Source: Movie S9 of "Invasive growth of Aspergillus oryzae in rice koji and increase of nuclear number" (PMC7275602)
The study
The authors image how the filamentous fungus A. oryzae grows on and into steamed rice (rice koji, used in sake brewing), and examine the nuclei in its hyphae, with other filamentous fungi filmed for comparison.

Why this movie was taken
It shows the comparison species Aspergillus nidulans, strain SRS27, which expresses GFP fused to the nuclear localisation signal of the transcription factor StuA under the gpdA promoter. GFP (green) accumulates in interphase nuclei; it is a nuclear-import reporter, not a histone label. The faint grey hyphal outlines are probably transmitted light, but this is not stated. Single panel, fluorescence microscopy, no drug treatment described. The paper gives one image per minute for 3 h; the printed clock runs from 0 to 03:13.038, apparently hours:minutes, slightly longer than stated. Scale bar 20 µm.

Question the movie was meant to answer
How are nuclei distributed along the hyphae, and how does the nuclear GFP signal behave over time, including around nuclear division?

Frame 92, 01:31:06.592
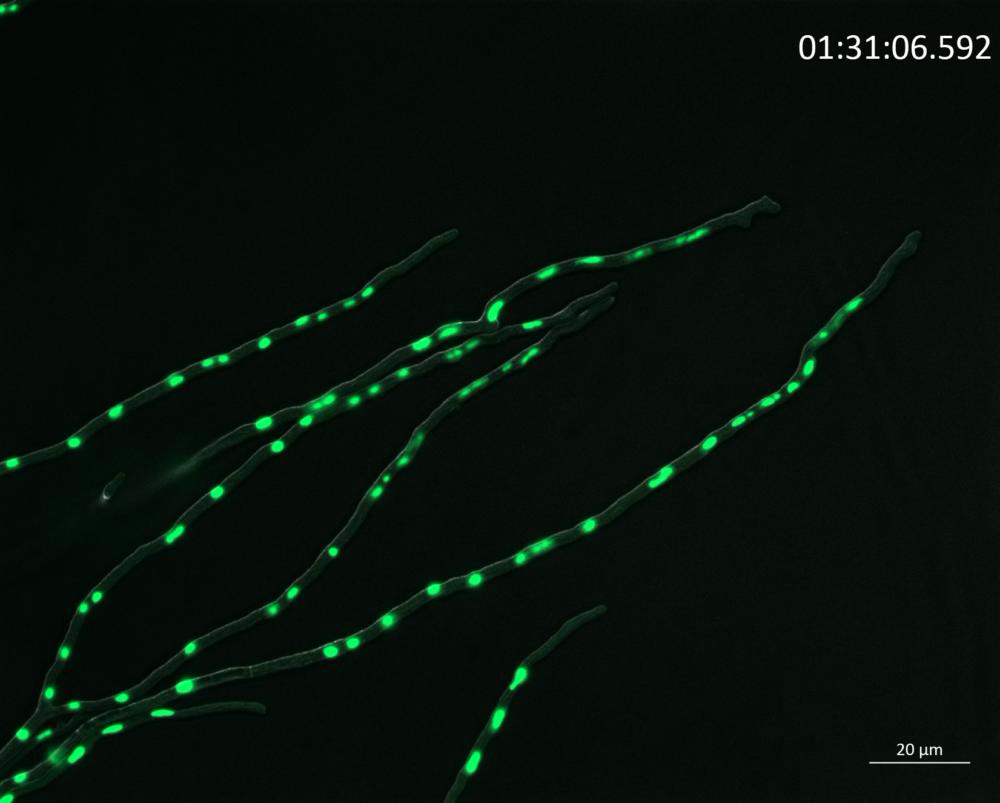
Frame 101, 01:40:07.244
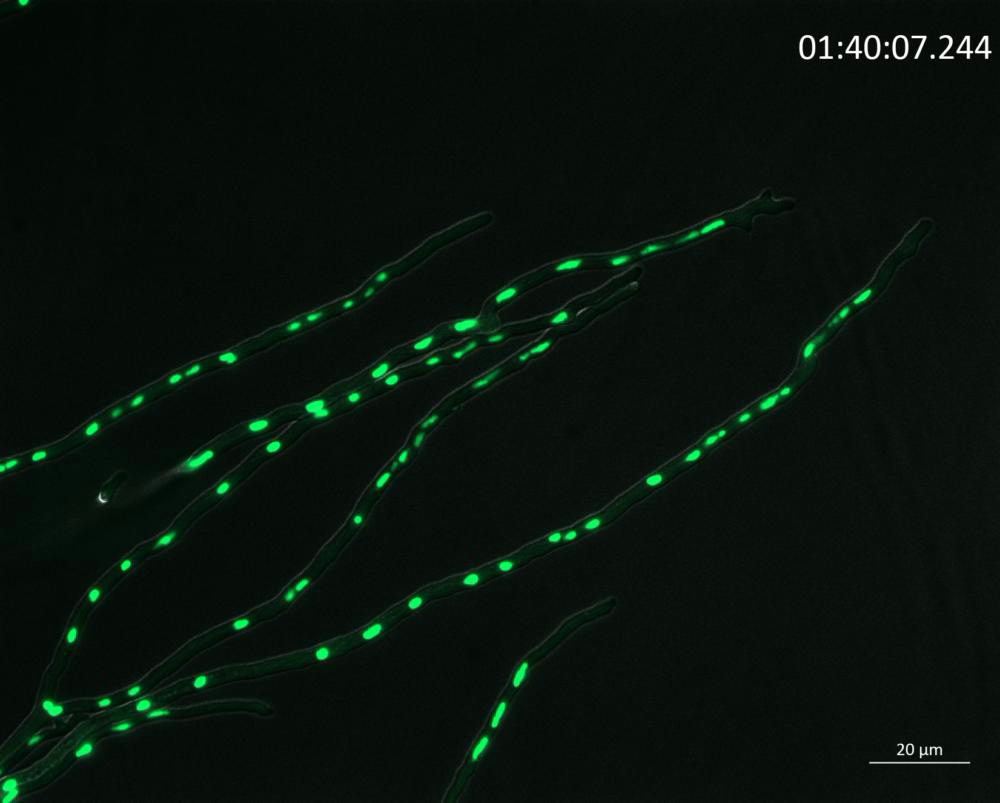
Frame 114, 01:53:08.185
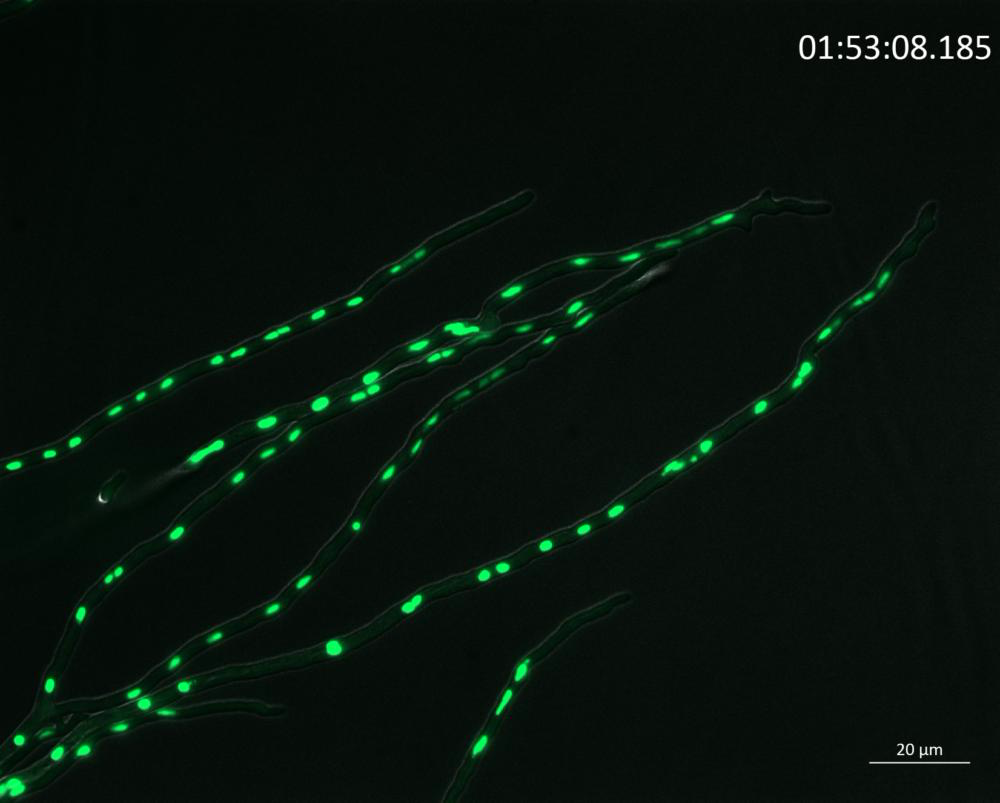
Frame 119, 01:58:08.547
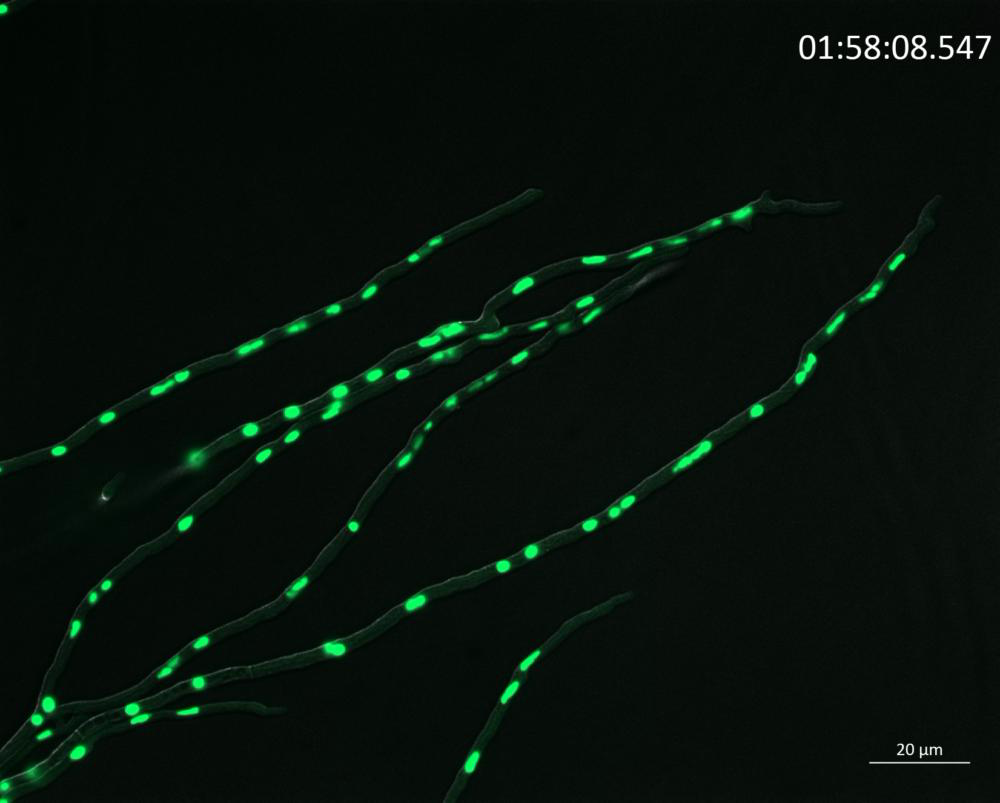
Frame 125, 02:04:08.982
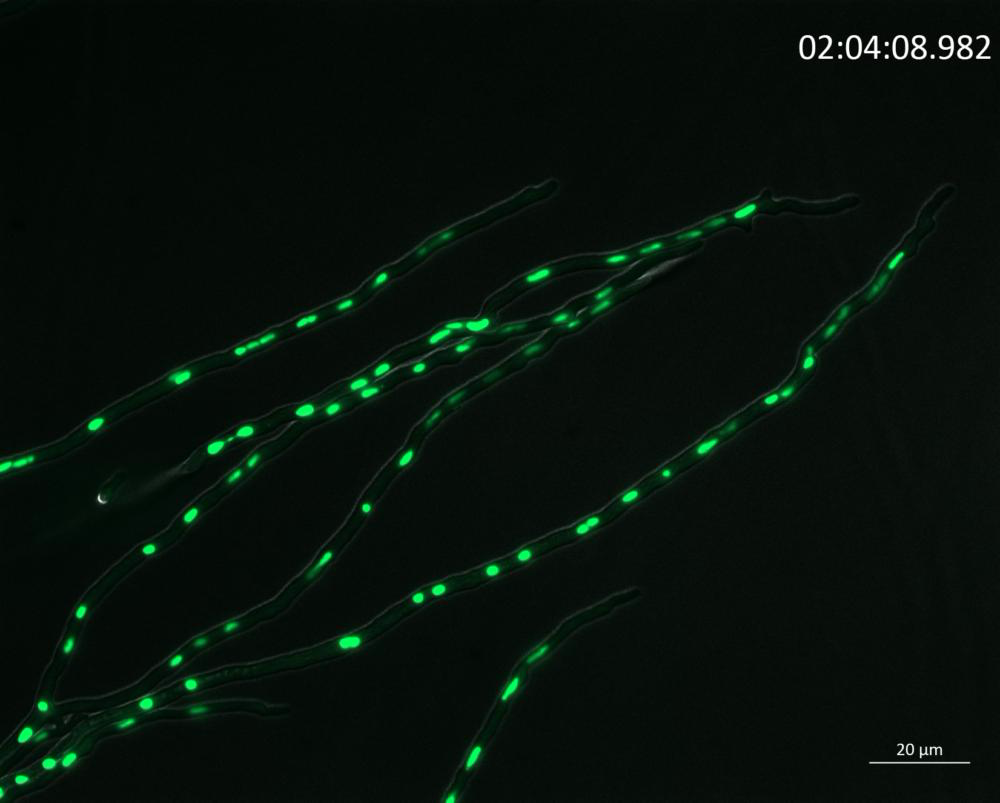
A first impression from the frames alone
One nucleus stays small and round for well over an hour while its neighbours are larger and elongated. Seen: after the branch divides (GFP back at about 34-35 min), a compact dot-like nucleus is recognisable in most in-focus frames from about 72 min to the end. It is clearly smaller than its neighbours, stays round where they are stretched, and drifts slowly tipward while neighbours make jumps of many micrometres. It does not visibly grow to match them. That it is the same nucleus throughout is inferred from its position and look. Inference: it may be an unequal mitotic product (aneuploid or a fragment), a nucleus with reduced import, or a nucleus poorly coupled to dynein and so neither stretched nor pulled. The notes do not mention it.

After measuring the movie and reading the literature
A nucleus born small stays small for hours
In one hypha of the mould Aspergillus nidulans, one nucleus reappears after a shared division smaller and dimmer than its neighbours and, although it grows, it is still only about half their size more than two hours later in the same cytoplasm.

Nuclei of an Aspergillus nidulans tip compartment share one cytoplasm and divide nearly together. GFP here is an import cargo: it spills out at mitosis and is taken back afterwards. The first reader noticed one small round nucleus in a thin branch from about 72 min.

What cannot be tested should come first. The reporter does not show DNA, spindle poles or microtubules; the nucleus's sister could not be assigned, and its branch does not divide again before the end. Its cause is therefore inference.

What is seen is one nucleus. Nuclei in the branch refill from frames 35-36. By about frame 40 a dim dot lies beside a brighter nucleus, with a peak of 66 against 197 at frame 41 and 164 against 244 at frame 49. Afterwards it is nearly circular while neighbours are elongated about twofold. It is below its branch's median area in 101 of 101 usable frames and the smallest by area in 79, though the smallest by GFP in only 50. Compared with its two nearest neighbours at matched focus phase, its area ratio is 0.30-0.65 throughout, so defocus or an end-on view does not explain it.

Several measurements go against the description, and one against my own first reading. The nucleus grows about twofold, not zero. It travels 47 um tipward with a larger median step than its neighbours, though with fewer large jumps. Branch-wide medians suggested that neighbours kept growing after it stopped, but the two nearest neighbours level off too. Its ratio to the branch rises to 0.76 at frames 94-102 before falling to 0.38. Identity is inferred across blur at 50-52 and 144-146, an overlap at 66-70, a size step at 88-95 and a backward jump at 164-165.

The best reading is a nucleus that left mitosis about half-sized and stayed so, growing roughly in proportion. Ordinary size variation is a serious rival: a second small round nucleus in the large hypha is the smallest there in 18 of 18 frames at 122-142 (also 34, 39).

The paper uses this movie for synchronous mitosis and nuclear doubling only; its size data concern A. oryzae. Unequal nuclei after mitosis are known in the A. nidulans src1 mutant, and wrongly sized nuclei generally correct within one cycle in fission yeast. What remains new is one half-sized, importing nucleus followed for over two hours in a growing hypha: a modest new case of a known kind.

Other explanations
1. Ordinary tail of nuclear-size variation in a multinucleate hypha (30%). For: a second small round nucleus, 18 of 18 frames smallest in its hypha, and small elongated nuclei near thin tips. Against: T sits 2.6-3.0 SD below branch neighbours. Differs from the best reading only in whether anything went wrong.
2. Delayed or reduced import with normal DNA (8%). For: dimmer than its neighbour at f41-49. Against: later reaches saturated peaks, so it is small rather than empty; blur also dims small objects.
3. Poor dynein/microtubule coupling as primary cause (4%). For: round, fewer large steps. Against: 20 um/h tipward and larger median step than neighbours. No microtubule marker, so untested.
4. End-on view, defocus, or different nuclei in turn (3% for the whole record). Against: low area and low GFP together, matched focus phases. The size step at f88-95 and the gaps mean a single swap is not excluded; f94-143 is the safest continuous stretch.
A micronucleus-like fragment is a sub-case of the best reading; less favoured because T grows and imports strongly.

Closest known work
Nearest opened: PMC4492595 (passages). A. nidulans src1 deletion gives irregular nuclear size and, after mitosis, nuclei in one cell that differ in NLS-DsRed import. Same: unequal nuclei in one cytoplasm, import reporter. Differs: lethal mutant in small arrested germlings. Left as new: following one importing, half-sized nucleus for over two hours in a growing hypha of a strain not described as mutant.
PMC6899009 (opened, passages): fission yeast; aberrant nuclear/cell volume ratios, rarely from asymmetric nuclear division in wild type, correct generally within one cell cycle. Differs: uninucleate daughters, and they correct; T does not reach its neighbours in ~2.3 h.
PMC12456952 (opened, passages): A. oryzae nuclei smaller across whole dense hyphae (2.4 vs 1.6 um), haploid. Differs: hypha-wide, not one among larger ones.
PMC6095493 (opened, passages): parasynchronous semi-open mitosis and histone exchange; passages read do not cover size outliers.
PMC6737286 (not opened; abstract): nuclear number and size vary in Lentinula.
PMC8491657 (not opened; abstract): fly neural stem cells make very unequal sibling nuclei.

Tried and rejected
Rejected: 'no growth' and 'slow drift'; and my own idea that T stops growing while neighbours continue, which failed against the two nearest neighbours split by focus phase. Uniqueness rejected: linking all nuclei (90 tracks of at least 25 points) and a small-and-round search (T met it in 50 of 66 frames, 109 of 5,809 detections overall, T included) led to a second candidate. Automatic track jumped to a larger neighbour at f145-165; replaced by hand-checked positions, so that stretch depends on my reading. Drift, duplicates and focus checked. T's sister not assignable. A. oryzae movies not used as control. Ten searches of open papers only; absence of a direct match is weak evidence.

